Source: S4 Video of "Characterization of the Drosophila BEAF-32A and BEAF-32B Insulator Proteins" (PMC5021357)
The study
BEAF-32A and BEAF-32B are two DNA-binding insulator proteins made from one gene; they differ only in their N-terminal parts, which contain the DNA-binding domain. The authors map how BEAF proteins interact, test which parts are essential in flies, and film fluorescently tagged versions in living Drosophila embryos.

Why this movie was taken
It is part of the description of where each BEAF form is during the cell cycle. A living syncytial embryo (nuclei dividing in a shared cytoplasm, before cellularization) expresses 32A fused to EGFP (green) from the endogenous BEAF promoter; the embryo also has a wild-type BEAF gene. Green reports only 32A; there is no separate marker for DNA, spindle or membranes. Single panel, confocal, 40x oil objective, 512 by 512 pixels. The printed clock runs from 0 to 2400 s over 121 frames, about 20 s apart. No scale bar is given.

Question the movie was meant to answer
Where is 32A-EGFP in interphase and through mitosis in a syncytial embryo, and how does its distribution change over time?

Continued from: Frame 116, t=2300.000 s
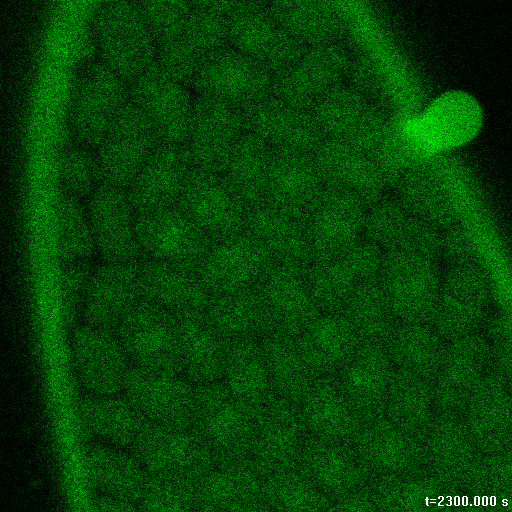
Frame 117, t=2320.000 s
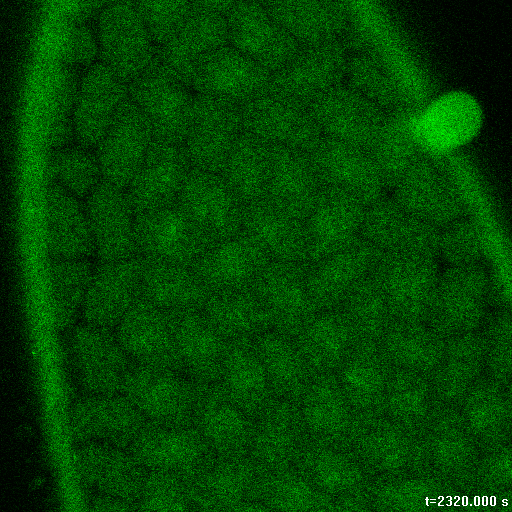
The nuclei probably keep their slight excess of 32A-EGFP, now for at least 40 s, and still show no clear spindle shapes. Many of the soft, rounded bodies hold the same positions within their buds, even though the embryo's outline widens and the surface lobe loses part of its base while its tip holds, so the plane has shifted back. Bodies that survive shifts in both directions are more likely to be nuclei than thicker cytoplasm at bud centres.

In at least two bodies, the brighter grainy spot suspected at 2300 s is again near the same place. That modestly favours 32A collecting at clustered chromosomal sites, as it did soon after entry in the second mitosis, although the spots remain close to the noise. The nuclei would then be in prophase or prometaphase, with most 32A still diffuse. The furrows between buds keep their layout, and no bud divides.

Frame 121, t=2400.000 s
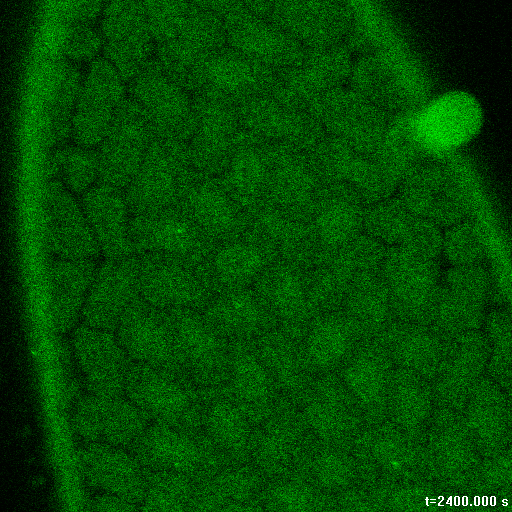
The nuclei are probably in prometaphase or metaphase of a third mitosis as the movie ends, with most 32A-EGFP diffuse and a little gathered at chromosomal sites. In a body followed since 2320 s, the grainy spot recurs at nearly the same place, is a clear focus at 2360 s and a close pair at 2400 s; foci are also distinct in a few other bodies by 2400 s. This strengthens the case for mitotic chromosome binding, though most bodies lack foci. Some bodies look oval, but clear spindles are lacking and no pair separates toward opposite ends, so anaphase is not shown.

The 32A signal of the whole plane rises by about an eighth to a seventh between 2300 and 2400 s, as it did while 32A entered before the second mitosis, which also favours real mitotic entry over refocusing.

The furrows sharpen into thin dark lines around many units by 2380–2400 s. In other work, metaphase furrows deepen between neighbouring spindles and keep them apart (PMC4359736), which fits this stage, although small focal shifts contribute.

Overall, 32A is largely excluded from resolved interphase nuclei, enters around mitosis with a small focal fraction, and disperses after anaphase; the third cycle is only partly seen.

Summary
In this syncytial embryo, nuclei sharing one cytoplasm divide nearly in synchrony, and 32A-EGFP changes compartment with each cycle. At 0 s the nuclei are in mitosis: 32A is diffuse, slightly enriched in spindle-shaped domains, with one or two foci in many. The foci separate to opposite ends at 120–160 s, and enrichment and foci fade by about 260 s. Daughter nuclei then exclude 32A from about 300 to 820 s, falling to about two thirds of the cytoplasmic signal by 540 s, while cortical buds form at the margins. Between 820 and 860 s 32A floods in and the nuclei become slightly brighter than the cytoplasm, probably because their envelopes open. Foci and spindle shapes follow, a second anaphase runs from about 1040 to 1140 s, and 32A is nearly uniform by 1240 s. Daughter nuclei exclude it again from about 1260–1280 s, at twice the previous density, but fade from view after about 1540 s in a long interphase. Slightly 32A-rich bodies arise within 40 s at 2260–2280 s and a few gain foci by 2400 s, probably a third mitosis, without visible anaphase. Their spacing matches that early in the interphase, so no division was missed between.

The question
Partly. In the one well-resolved interphase, 32A-EGFP is mainly cytoplasmic and nuclei are depleted of it (300–820 s), apart from small spots in or at the rim of a few nuclei, mostly at 360–460 s. In mitosis it enters the nuclear region within about 40 s (820–860 s), stays mostly diffuse with weak spindle-region enrichment, and a small fraction forms foci that separate at anaphase (0–160 s and 880–1140 s). It then disperses (1240 s). The repeat of mitotic entry, foci and dispersal makes the pattern convincing, and another embryo of this study with marked histone shows the same exclusion from nuclei and enrichment around mitotic chromosomes. The next interphase shows low-contrast dark nuclei that later cannot be told from the cytoplasm, and the third mitosis is incomplete. Without DNA or envelope markers here, chromosome binding and envelope opening are inferred, and weak diffuse nuclear binding cannot be excluded.

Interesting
First, nuclei exclude 32A for more than eight minutes, although it is a DNA-binding protein, and the exclusion deepens early on while they swell. Slow import with dilution, cytoplasmic retention or competition from wild-type BEAF could explain this. I am confident of the exclusion, not its cause. Filming with a nuclear-pore marker, adding a strong import signal and removing wild-type BEAF would separate these.

Second, mitotic foci are few, appear soon after 32A enters and separate at anaphase. They may be clustered binding sites, perhaps satellite repeats, that persist through division. I am fairly confident they are chromosomal, but not of their sequence. DNA FISH, histone-RFP imaging at higher resolution and a 32A DNA-binding mutant would test this.

Third, diffuse 32A is slightly enriched around spindles, and signal in the whole plane rises by about a fifth at the second mitotic entry. The enrichment may be weak binding to spindle components, or simply more accessible volume where organelles are excluded; the rise may reflect redistribution in depth. I am confident of both, unsure of their meaning. Free EGFP of similar complex size, filmed in z-stacks with a tubulin marker, would show whether they are specific; FRAP would test binding.

